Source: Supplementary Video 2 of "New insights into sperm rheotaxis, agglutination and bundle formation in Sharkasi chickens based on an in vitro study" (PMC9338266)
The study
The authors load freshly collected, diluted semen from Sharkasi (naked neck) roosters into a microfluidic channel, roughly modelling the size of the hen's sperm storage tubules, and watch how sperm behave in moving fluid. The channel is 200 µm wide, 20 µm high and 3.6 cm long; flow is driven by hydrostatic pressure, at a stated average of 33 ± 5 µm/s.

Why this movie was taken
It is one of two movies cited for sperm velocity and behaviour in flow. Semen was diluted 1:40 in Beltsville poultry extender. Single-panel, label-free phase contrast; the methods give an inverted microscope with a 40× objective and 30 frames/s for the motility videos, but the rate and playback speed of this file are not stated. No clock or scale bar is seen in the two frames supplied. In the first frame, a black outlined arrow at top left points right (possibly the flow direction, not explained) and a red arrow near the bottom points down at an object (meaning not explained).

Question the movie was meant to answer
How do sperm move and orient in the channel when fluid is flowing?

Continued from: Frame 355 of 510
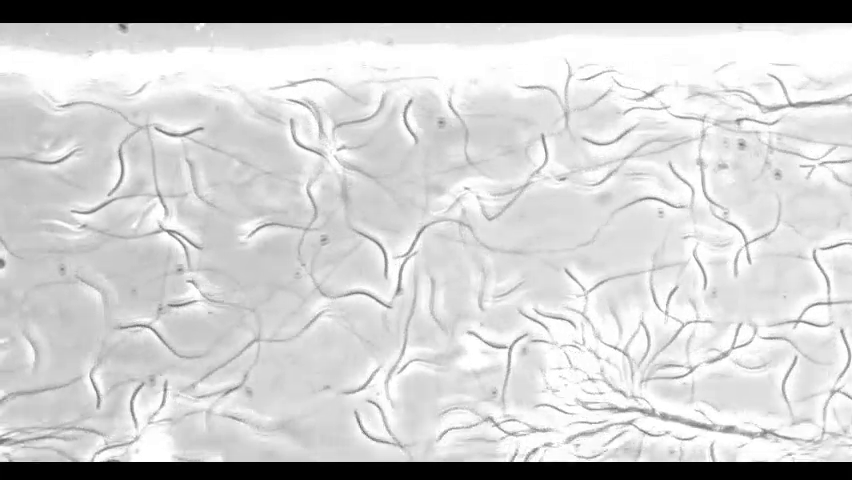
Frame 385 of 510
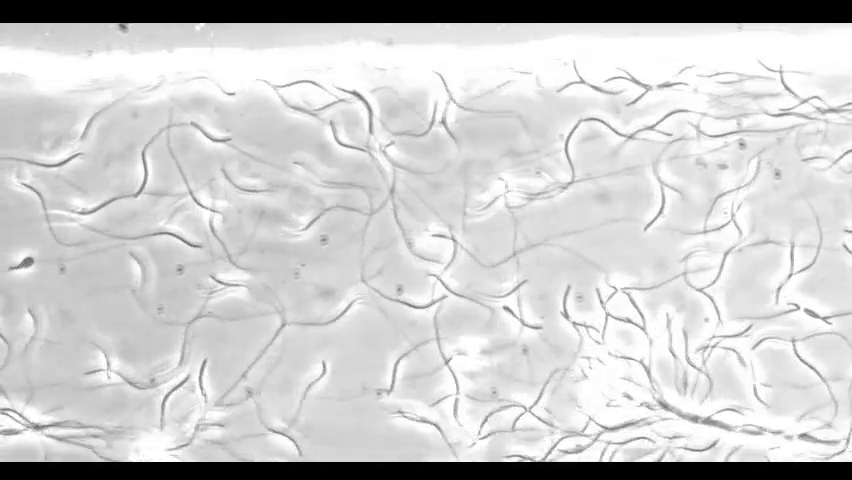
Attachment keeps several sperm in place whatever their heading. The rigid pair near the upstream end, one facing upstream and one downstream, the flexing downstream-facing cell beside them and the blurred one near the fan all remain beside the same fixed specks while the tangles slide past, supporting adhesion to the glass or a fixed tether.

A separate sperm entering beside the pair comes close to rheotaxis. Its head end barely shifts as its body swings from crosswise to lie more along the channel, head upstream. It could be nearly matching the flow, but if its head is caught, flow would sweep its tail downstream in the same way. Crossing flagella make its identity less certain.

A compact dark body, perhaps debris or an abnormal cell, since a faint thread seems to trail downstream from it, enters and drifts more slowly than the nearby tangle. It may lie closer to glass, where flow is slower, so slow drift alone cannot prove upstream swimming.

The deeply bowed sperm still faces downstream, and the fan's heads stand up and separate again while its stalk drifts on.

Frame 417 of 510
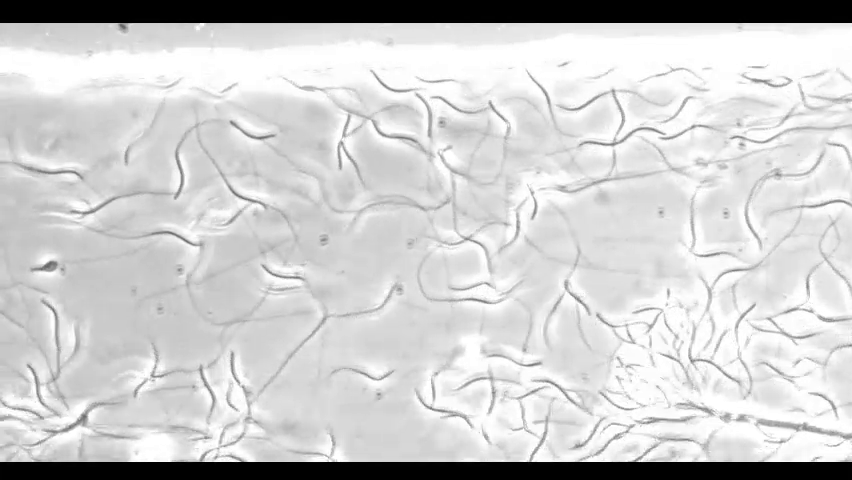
Attachment keeps some sperm still, and towing carries others whose shape hardly changes. The rigid pair near the upstream end remains beside the same fixed specks, one head upstream and the other downstream, so its hold is adhesion rather than thrust. The near-rheotactic sperm that lay beside them is a different cell: its head creeps only slightly downstream and then fades under the flexing attached sperm, so whether it was swimming or caught stays open. The deeply bowed sperm slides past with its bow intact, about as far as the forked strand downstream, whose straight arm is probably a taut, tethered flagellum.

Above the fan, one sperm nearly holds its head end in place as it leans from crosswise toward upstream, then apparently slips downstream, though crossing cells blur its identity. Active bending could briefly offset transport, but its faint tail may be held.

Another star-shaped cluster emerges at the lower edge of the field, its heads splayed from a drifting node; no side wall is visible there. The fan's heads sweep upstream and reopen without stopping its stalk.

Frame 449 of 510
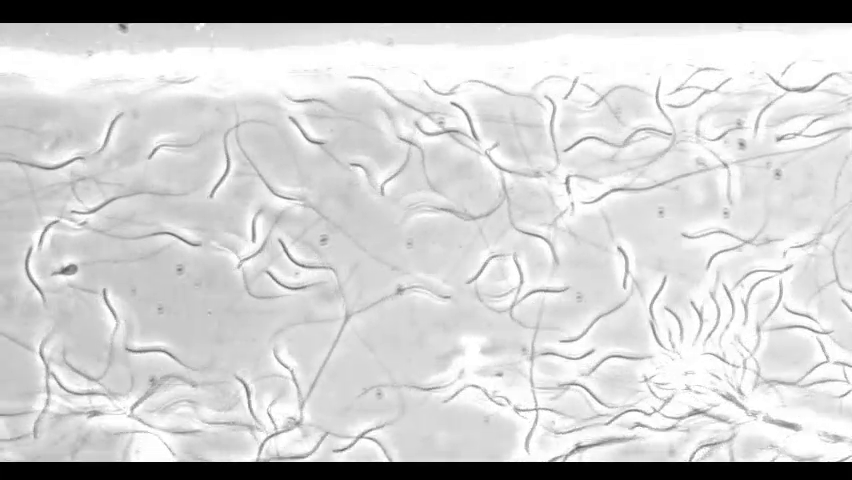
A sperm beside the cluster at the lower edge of the field shows its thrust probably offsetting the flow, though it makes little or no upstream travel. With its head upstream and tail trailing, it holds its place along the channel for roughly 20 frames as the cluster's node drifts up to it, then starts to slip downstream itself. Its head also moves toward the upper wall, so active swimming is likely, but its faint tail may be caught and the head merely pivoting.

Lagging alone does not prove swimming: the compact dark body, with no visible beat, moves much less than that node, and the forked strand lags similarly. The deeply bowed sperm now outpaces that strand, so my earlier match in their drift did not last.

The rigid pair upstream stays in place, supporting adhesion. In the cluster, a tail-held sperm keeps its head toward the upper wall while its bend reverses. The fan's heads rise into a broad spray, yet its stalk drifts on.

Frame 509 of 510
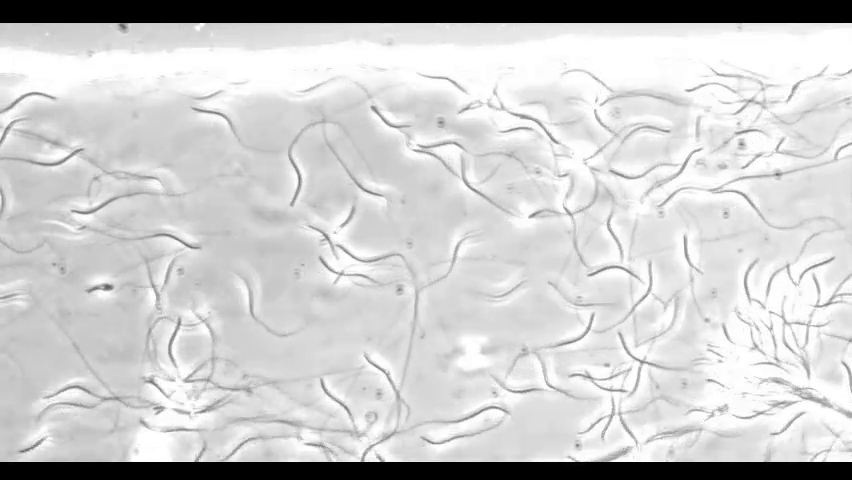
The sperm that had been holding against the flow no longer does: still facing upstream and toward the upper wall, with its tail trailing, it is carried past the cluster at the lower edge, moving about twice as far as that node and about one and a half times as far as the fan. Its earlier hold was therefore brief. It may have been released from a faint tail tether, or have shifted to a depth where the fluid runs faster; in so shallow a channel, flow speed depends mainly on depth, so moving across the channel here should matter less.

The two held cells upstream remain at the same fixed specks, one facing downstream and the other upstream, so adhesion still explains their retention better than swimming. In the lower cluster, heads stand toward the upper wall, cross and curl into loops around the drifting node. The forked strand's straight arm swings across the channel and bows, so it was not lastingly taut. The fan's heads keep spreading while it drifts on.

By the end, the sperm have shown vigorous beating and widespread tethering, with some upstream orientation and one short upstream advance followed by near-stationary holding, but no sustained upstream migration. In this crowded field, population-wide rheotaxis remains unproven rather than excluded.

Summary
Rooster sperm beat their flagella to generate thrust, but here most of the sperm that can be followed are tail-held in shared networks, so beating bends and pivots them while flow moves the network. The file's frame rate is unstated; at 30 frames/s it would last about 17 s. From frame 1, dozens of heads splay from the fan's thick stalk, which slides downstream throughout, despite repeated opening and flattening of the fan. A second, star-shaped tangle enters by frame 139, and by frame 253 its sperm radiate from one node in several directions. A smaller network is seen at frame 329 and a cluster at the lower edge of the field at frames 417–509. In frames 297–316 one upstream-facing sperm advances against the flow by about two-thirds of its head-and-midpiece length, then nearly holds its place until about frame 347, while a neighbour heads downstream faster than the tangles. Two rigid sperm near the upstream end, one facing each way, stay fixed from frame 1 to frame 509, and a third beside them flexes but also stays.

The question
The movie answers partly. It shows that sperm beat vigorously in flow, that networks drift downstream (frames 1, 139, 253, 329, 509), and that headings are mixed. Sperm on different sides of one node face different ways in nearly the same flow (frames 253, 329), so attachment strongly influences orientation. A few cells facing upstream do oppose the flow: one gains ground at frames 297–316, and one beside the lower cluster holds its place for roughly 20 frames before frame 449, but by frame 509 it had been carried downstream. I saw no sustained upstream migration. Rheotaxis as a population response is neither shown nor excluded, because few cells are demonstrably free and tails are faint. Speeds are only rough. If the file plays at 30 frames/s and the dark head and midpiece is the 22 µm measured in this breed (PMC9640612), the tangles drift at about 14–17 µm/s, and the advancing sperm moves at about 40 µm/s relative to them, near the 43 µm/s average path velocity reported for Sharkasi sperm (PMC9640612). That drift is below the quoted 33 µm/s mean flow, perhaps because the cells in focus lie near the glass or playback is slowed.

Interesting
First, flagella merge into a stalk while heads stay splayed (frames 1, 139, 205, 329). This is probably one of the thread-like bundles that Sharkasi sperm form by agglutination within seconds of ejaculation, with a coating over heads and tails (PMC9640612). The arrangement is clear; whether coating, mucus or simple entanglement binds these tails is not. Membrane and mucin labelling, washing, and a higher dilution, which broke up bundle networks in that study, could separate these.

Second, the fan keeps spreading outward but makes no headway, whereas a single sperm briefly does. Opposing thrusts may largely cancel, so this form of clumping could cost sperm upstream progress, although bundles have been judged by eye to move with or against flow and to increase positive rheotaxis (PMC9640612). I am moderately confident; drag on a large tangle could suffice. Stopping flow, or comparing immobilised and live clusters with nearby tracer beads, would test this.

Third, two neighbouring sperm keep fixed places with opposite headings and no visible beat throughout, so adhesion can hold sperm without rheotaxis or even motility. A strong tendency to stick to channel walls is described for this breed's bundles (PMC9640612); whether it matters in storage tubules is speculation. I am sure they are held, less sure by which part. Flow reversal, non-stick coatings and high-magnification imaging near the glass would identify the attachment site, and oviduct epithelial cells could test its relevance.

